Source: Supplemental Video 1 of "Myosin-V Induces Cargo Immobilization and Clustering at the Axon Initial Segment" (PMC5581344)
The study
The authors combine two chemically induced heterodimerization systems to attach different motor proteins to the same cargo at chosen times in living cells, and test how kinesin and myosin-V together affect cargo transport, first in COS7 cells and then in neurons.

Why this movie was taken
It is the test of the two-step assay in a COS7 cell. The cell expresses PEX3-mRFP-FKBP-linker-GID1, which labels peroxisomes and carries docking sites for both motors, plus Kif17-GFP-GAI (kinesin) and MyoVb-iRFP-FRB (myosin-V). Gibberellin links the kinesin to peroxisomes; rapalog, added 25 min after gibberellin, links myosin-V. Labels "+ Gibberellin" and "+ Rapalog" mark the additions. Single panel, apparently the peroxisome signal in inverted contrast (dark = fluorescence). Widefield, 40x, 37°C, one frame per 30 s for 60 min; the printed clock reads 00:00 in both first and last frames, probably because it wraps at 60 min. No scale bar in the frames shown.

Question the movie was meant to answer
How do the distribution and motility of peroxisomes in the cell compare before any addition, after gibberellin, and after rapalog?

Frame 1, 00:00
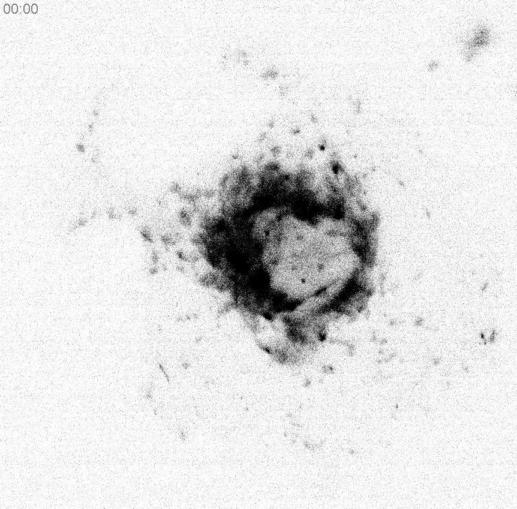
Peroxisomes in this COS7 cell are gathered around the nucleus, with no recruited motor expected to be acting on them yet. PEX3 anchors the mRFP reporter and both docking sites in the peroxisome membrane, so the signal shows where the cargo is. It forms a dense, lopsided collar around a paler area, most likely the nucleus, and the organelles are too crowded there to resolve singly. Only sparse puncta occupy the surrounding cytoplasm, whose edge is unlabelled.

COS-7 peroxisomes usually spread evenly through the cytoplasm, and only about 5% make microtubule runs in control cells (PMC5888202). Microtubule plus ends mostly point outward, so Kif17 joined through GAI–GID1 by gibberellin should carry peroxisomes toward the periphery. Myosin-V instead walks on actin, which is dense at the cortex; rapalog will couple it through FRB–FKBP to the same organelles. The experiment then asks whether myosin-V assists, redirects or holds back kinesin-driven cargo.

The absence of an addition label fits a baseline state. Such tight central clustering is therefore probably not the resting arrangement: high Pex3 makes peroxisomes cluster in yeast and alters them in flies (PMC12238565), so overexpression is one candidate, and dynein-driven transport or tethering near the nucleus another. One still frame cannot show motility, so even the short streak in the outer cytoplasm could be either an elongated peroxisome or one that moved during the exposure.

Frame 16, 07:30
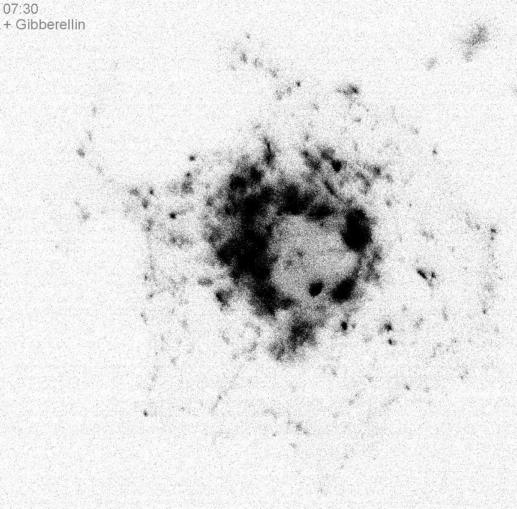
Kinesin is probably beginning to pull peroxisomes out of the central cluster. During the baseline the collar kept its overall shape while the scattered outer organelles already changed position between frames. The gibberellin label appears at 04:30; the perinuclear share of the signal, nearly flat until then, falls steadily from about 06:00. By 07:30 the collar has thinned and split into separate clumps with gaps, while more puncta occupy the surrounding cytoplasm. Some form short radial files, as expected of cargo on microtubules, and others line up in a new row far from the nucleus, perhaps near the cell margin.

Gibberellin binding reshapes GID1 so that it captures GAI, joining Kif17 to the PEX3-anchored sites. A response within two to three minutes fits entry, binding and the first runs, but most cargo remains central, perhaps because motor loading is incomplete or crowded organelles hold one another back.

Not all clumping is due to gibberellin: a thin streak at the nuclear border had already given way to compact bodies by 02:30. Frames 30 s apart cannot trace individual runs, so outward transport is inferred from the redistribution.

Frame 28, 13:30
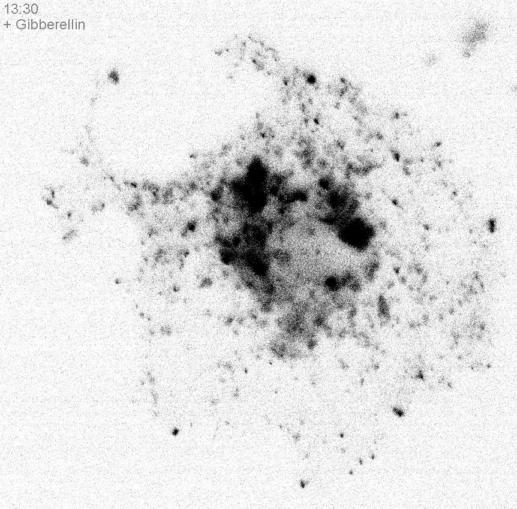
Kinesin-driven export now dominates, and peroxisomes are reaching the ends of the cell's arms. The perinuclear collar thins steadily over these six minutes, most clearly below the nucleus, while puncta fill the surrounding cytoplasm. Bleaching alone would dim the centre without adding peripheral organelles, so this is redistribution.

Peroxisomes increasingly trace the cell outline, including the concave edge between two arms, which supports the earlier guess that the distant row lay near the margin. A compact spot holds at the lower tip from about 10:30, and others occupy the upper-left arm tip and the right margin by 13:30. These are probably several organelles gathering where microtubule plus ends stop and Kif17 runs out of track.

Release is uneven: dense clumps remain beside the nucleus, especially the one on its right, which has barely moved. Its peroxisomes may be stuck together, poorly loaded with motor or held by dynein; this signal cannot distinguish these, since Kif17 itself is not shown.

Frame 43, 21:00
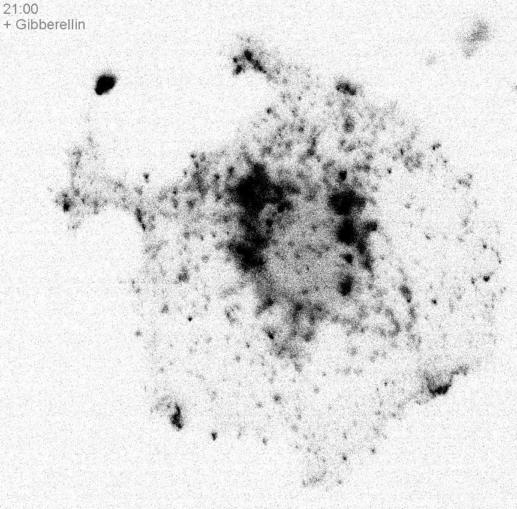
Kinesin-driven export continues, and the cell's extremities now collect and sometimes lose cargo. Rapalog has not been added, so any recruited motor here should be Kif17 alone. The upper-left arm tip is the clearest trap: its faint spot grows steadily into a large, dense body while few peroxisomes remain in the thin process behind it, as expected if plus-end-directed runs end there and few organelles return.

Kinesin alone can also keep cargo at a few other margin sites. A compact deposit at the lower-left corner, present since about 13:00, swells but stays near its place until 20:30, and a small spot on the left margin lasts from 12:00 to about 20:00. Other sites are less stable. The compact spot at the lower tip disperses by 16:30–17:00, and a cluster along the lower-right edge peaks around 17:00–17:30, then breaks up within a minute. New accumulations appear at the lower-right corner and upper arm tip by 21:00. Microtubule remodelling, shifting cell edges or competing dynein could redistribute this cargo.

The dense clump right of the nucleus loosens from about 18:30 into a column of smaller bodies, so it was not permanently stuck; motor forces may be teasing it apart. The left clump still holds much of the cargo, so release remains incomplete.

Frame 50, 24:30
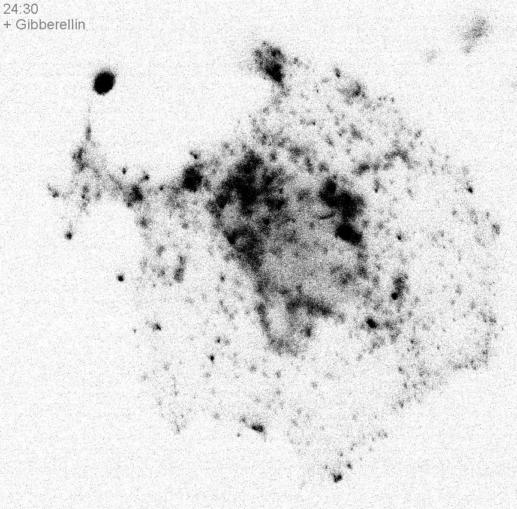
Kinesin alone keeps unloading the perinuclear store, and few of its peripheral deposits last. The left clump, the largest reserve at 21:00, opens into a mottled mesh by 24:30, while the column right of the nucleus loses its lower bodies and leaves two compact masses. Crowded peroxisomes are thus still being pulled free, though not all disperse: scattered ones at the base of the left arm condense into a dense cluster.

At the margin, the lower-left deposit breaks up by about 22:00, after holding for some eight minutes. The lower-right corner shrinks to a point, then spreads along the edge by 23:30, as a small cluster forms at the lower tip. Plus-end delivery therefore seems to continue without firm anchoring, perhaps because microtubule ends or cell edges shift. The upper-arm cluster compacts, then moves toward the cell body, probably carried by a remodelling or retracting arm. The upper-left body persists and rounds up, isolated behind a thin process.

Rapalog is still absent, so this instability is the kinesin-only reference for myosin-V: of the spots tracked along the main cell margin since gibberellin, only about one in fifty stayed in place for five minutes or more.

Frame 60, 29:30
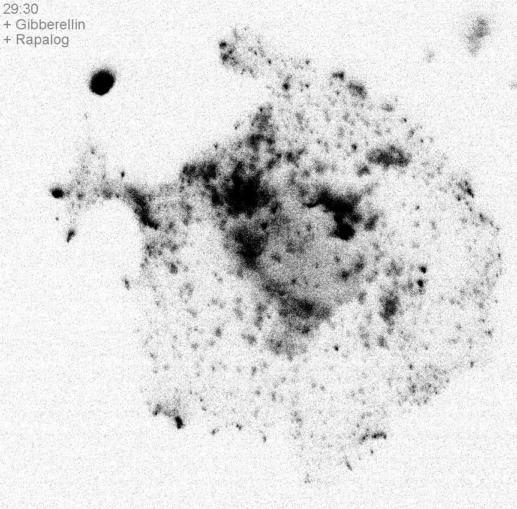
Kinesin alone drives this interval; the rapalog label first appears at 29:30 itself, so these changes should not be credited to myosin-V. Peroxisomes keep leaving the perinuclear region, yet outside the upper-left body the margin's share of the signal has hardly grown since about 22:00: delivery and loss seem to balance there, and the exported cargo fills the cytoplasm between. Deposits relocate within minutes. The upper-arm cluster scatters by 26:00–27:00, and its organelles then outline a lobe bending left, so that arm was remodelling rather than simply retracting. Cargo at the lower tip gathers until 27:00, then spreads along a broadening edge. In the left arm, one deposit swells and disappears before another forms at the neighbouring tip. Shifting plus ends and cell edges could explain this turnover. The isolated upper-left body keeps growing, its thin process nearly empty.

Between 28:30 and 29:30 the left perinuclear cargo condenses into two masses, the right clump stretches, and loose cargo at the lower-left corner, gathering since about 28:00, becomes a dense deposit. Similar changes occurred earlier with kinesin alone, so this frame serves as the starting point for the two-motor phase.

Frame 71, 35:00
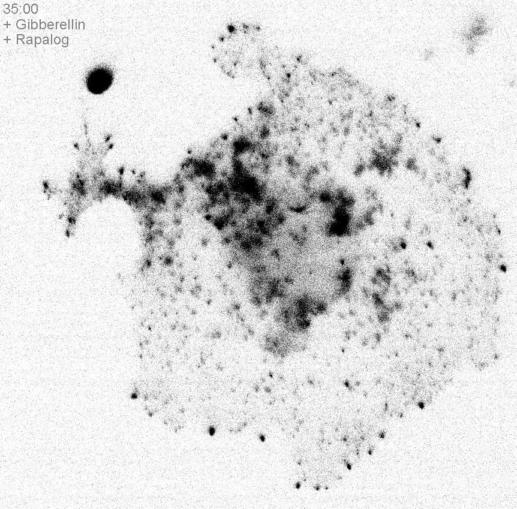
Myosin-V now probably acts alongside kinesin: within two to three minutes of rapalog, peroxisomes become markedly more stationary. Before, about a fifth of marginal puncta and a sixth of those in the outer cytoplasm were still in place 30 s later; by 32:30 these rise to about half and a third. The margin's share of the signal, level for eight minutes under kinesin alone, climbs again. A spot on the lower-left edge holds from 30:30 to 35:00, others at the lower tip from about 31:30, and one on the lower-right edge from 32:00, compact and separate where most earlier deposits swelled and spread. In the upper arm, a central cluster disperses around 32:00, and by 33:00–35:00 small puncta line its rim.

This fits rapalog joining MyoVb to FKBP, so that Kif17 delivers cargo along microtubules and myosin-V holds it on cortical actin; in the fly oocyte, myosin-V likewise anchors kinesin-1 cargo at the cortex (PMC7112953). A quieter cell edge alone would not slow organelles away from it; there, MyoVb may be catching on inner actin. Myosin is not shown.

Not everything is anchored: the left arm-tip body breaks up by 31:30, and smaller puncta then occupy neighbouring tips. Perinuclear unloading continues at about its former pace, as the left masses loosen into a mesh; the right clump stays compact until 34:30 and starts to fragment at 35:00.

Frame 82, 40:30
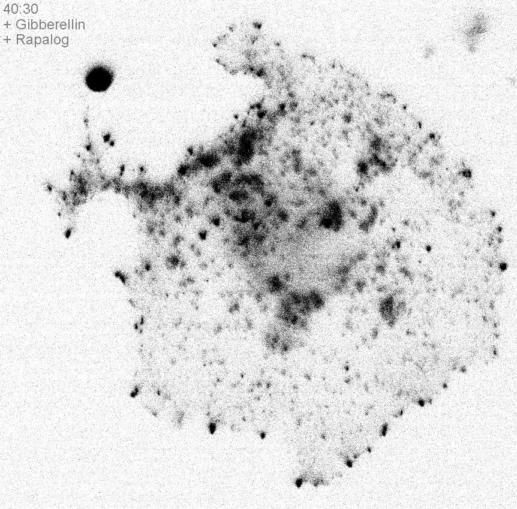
Peroxisomes are now being held at the margin while cargo still leaves the nuclear region, which strengthens the case for myosin-V anchoring. Most compact spots along the lower and lower-right edges, plus one at the right margin, barely shift relative to the cell in five and a half minutes, and several grow. New spots appear on the left margin from about 37:00–38:00 and strengthen by 40:30, one of them near where a spot had stayed for minutes under kinesin alone. Kif17 is thus probably still supplying cargo that MyoVb retains on cortical actin.

The slowdown is not confined to the edge: puncta in the outer cytoplasm also stay put more often than before rapalog. Yet the perinuclear share keeps falling at about the kinesin-only pace, which argues against a general arrest of transport. The right clump breaks up between 35:00 and 36:30 and sheds most of its cargo; its remnant rounds up by 37:00, stretches along the nuclear border by 38:00 and draws out a tail by 39:30 before shortening again, as if pulled by competing motors or microtubules. The left masses open further into a mesh, part of it gathering beneath the concave edge between the two arms.

Anchoring is not uniform: puncta around the upper arm still rearrange. The lower edge itself moves little, which may add to the stillness of its spots.

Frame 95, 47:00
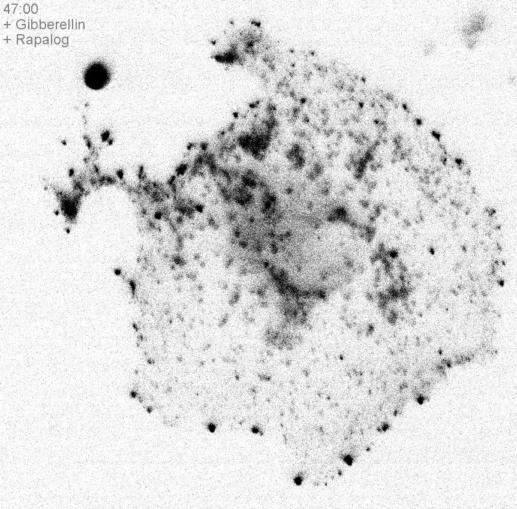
Kinesin and myosin-V together keep shifting the balance toward the margin until about 46:00, when the central store stops shrinking; most edge deposits stay put. The right perinuclear clump curls into a crescent by 42:30, thins by 44:00 and ends as a small body with a tail. The left mesh becomes sparser, but a dense patch gathers beneath the concave edge between the two arms, so part of that cargo has moved outward only a short way. The cargo below the nucleus flattens into a narrow band along its border by 44:00, perhaps aligned on microtubules there.

Spots along the lower edge hardly move, and more puncta now line the upper-right margin, as expected if Kif17 delivers and MyoVb retains. However, where the lower-right edge becomes concave from about 45:00, puncta shift inward with it and blur into a line. Peroxisomes there seem coupled to the cortex, but their fixed positions elsewhere partly reflect a quiet edge.

Retention is still local: large deposits form at the left-arm tip, shifting along it from 44:00, and in the upper arm by 46:00–47:00, much as with kinesin alone.

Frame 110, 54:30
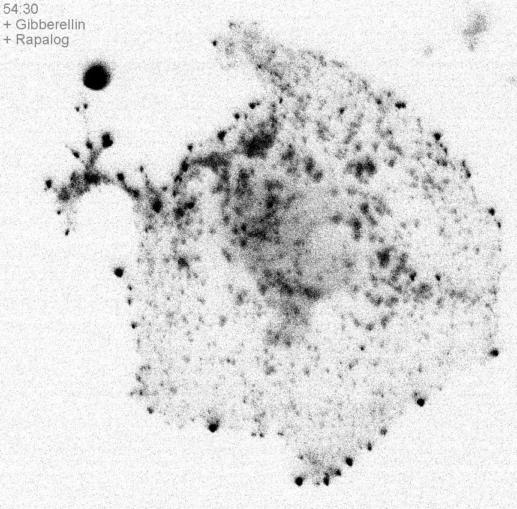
Kinesin and myosin-V now hold the cell near a balance: cargo still moves locally, but the perinuclear and marginal shares hardly change over the interval. Compact spots persist at the lower tip, on much of the lower-right edge, on the left margin and on side branches of the left arm, consistent with local MyoVb capture on cortical actin. The arms behave differently. The left-tip deposit disperses after 49:30 and its cargo spreads back along the arm, while the upper-arm deposit is densest around 49:00–51:00, then breaks up and is gone by 54:00–54:30. Large clusters may outstrip the available actin attachments, or the arms may be remodelling.

Anchoring is also reversible at the edge: one lower-edge spot and a lower-left corner spot largely disperse by 54:30, although the edge there hardly moves. A quiet edge therefore does not guarantee retention. New spots form beside the lower tip and at the lower-right corner.

Near the nucleus, the right-hand crescent separates into bodies by 53:00, and the neighbouring cluster loosens toward the right margin. With no further net loss from the centre, this looks like local spreading rather than continued export; tethering by myosin-V, return by dynein or exhaustion of the releasable cargo could each set the balance.

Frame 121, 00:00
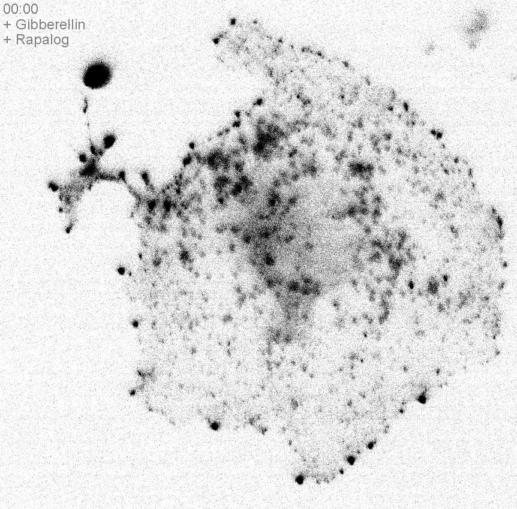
Kinesin and myosin-V end the hour with peroxisomes spread through the cell and along much of its margin, in a distribution that has hardly changed since about 46:00; a modest perinuclear store remains. The left mesh thins into separate bodies between 57:00 and 60:00, exposing a haze that could be out-of-focus organelles or PEX3 reporter in other membranes. The band below the nucleus compacts, then splits into several bodies at the end, so central cargo is still being rearranged.

Retention at the margin is selective. One spot each on the lower edge, lower-right edge and lower tip has held since about 30:00–32:00, and one on the left margin since about 40:00; fine puncta increasingly line the concave upper-left edge. But the lower-right corner spot is gone by 56:30, a lower-edge spot re-forms by 56:30 and weakens again, and spots that peak at the lower-left corner and beside the lower tip around 57:00 soon fade.

Overall, gibberellin shifts cargo outward, and the longer-lived small spots after rapalog fit MyoVb anchoring Kif17-delivered cargo. Progressive accumulation alone would not explain why organelles became more stationary within two to three minutes of rapalog, at the margin and further in. Without a cell lacking MyoVb, or one given gibberellin alone for the hour, an effect of the drug addition itself remains possible; the upper-left body persisted before rapalog too.

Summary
PEX3 places docking sites for two motors on each peroxisome. Gibberellin joins Kif17, a microtubule motor that mostly walks outward, and rapalog joins MyoVb, which walks on actin. At baseline (00:00), peroxisomes crowd around the nucleus with few elsewhere. The gibberellin label appears at 04:30; the perinuclear share falls from about 06:00, and by 07:30 the collar has broken up and puncta are spreading. By 13:30 they trace the cell outline, and by 21:00 large deposits fill several extremities. Most deposits shift or disperse within minutes, as expected if Kif17 delivers cargo without firmly anchoring it, although the upper-left body persists and two margin spots last about eight minutes. From about 22:00 the margin's share stops rising. Rapalog appears at 29:30. Within two to three minutes, peroxisomes at the margin and in the outer cytoplasm become much more stationary, compact marginal spots begin to last, and the margin's share climbs again. Central stores keep unloading at about the former pace until about 46:00, after which the distribution is steady. This fits Kif17 delivery followed by MyoVb capture on actin. Retention is selective: deposits in the arms and some edge spots still disperse. By 60:00, peroxisomes occupy the whole cell and much of its margin, with a modest central remainder.

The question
The movie answers most of this for one cell. Distribution: peroxisomes are perinuclear before any addition (00:00), are exported into the cytoplasm and into large marginal deposits after gibberellin (07:30–29:00; see 21:00), and form small, discrete marginal spots after rapalog (47:00 and the final frame). Motility: sparse outer organelles already change place between frames at baseline, and the crowded collar cannot be resolved; gibberellin brings net outward movement and rapid turnover of deposits. After rapalog the fraction of puncta still in place 30 s later rises from about 20% to 50% at the margin and from 15% to 35% in the outer cytoplasm. Margin spots lasting five minutes or more go from about 2% to 12% of those tracked. A neuron given the same two additions in the study's second movie also shows puncta staying in place more after rapalog, though more gradually. Frames 30 s apart cannot give run speeds or directions. The abrupt change, inside the cell as well as at its edge, makes gradual accumulation or a quieter edge poor explanations on their own; but with invisible motors and no cell lacking MyoVb, a direct effect of the addition is not excluded.

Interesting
Peroxisomes after rapalog settle at separate points along the margin rather than as an even rim (47:00, final frame), and a left-margin site had already held a spot under kinesin alone. These could be places where microtubule ends meet actin bundles or adhesions. I am fairly sure of the pattern, unsure of the cause. Imaging actin, paxillin and EB3 together, with MyoVb omitted or actin depolymerised, would test it.

The upper-left body grows under kinesin alone, changes little in size after about 33:00–35:00, and persists beyond a nearly empty process. It may be a swollen arm tip or a nearly severed fragment that cargo cannot leave; its growth could have stopped because supply ran out or because myosin-V held cargo elsewhere. I am confident it persists, not why. A membrane marker, microtubule imaging and photobleaching would show whether it remains connected.

A diffuse haze remains beside the nucleus as clumps thin (57:00–60:00). It could be out-of-focus peroxisomes or excess PEX3 in ER or mitochondria, which might also recruit motors. My confidence is low. Confocal imaging with PMP70, ER and mitochondrial markers would distinguish these.

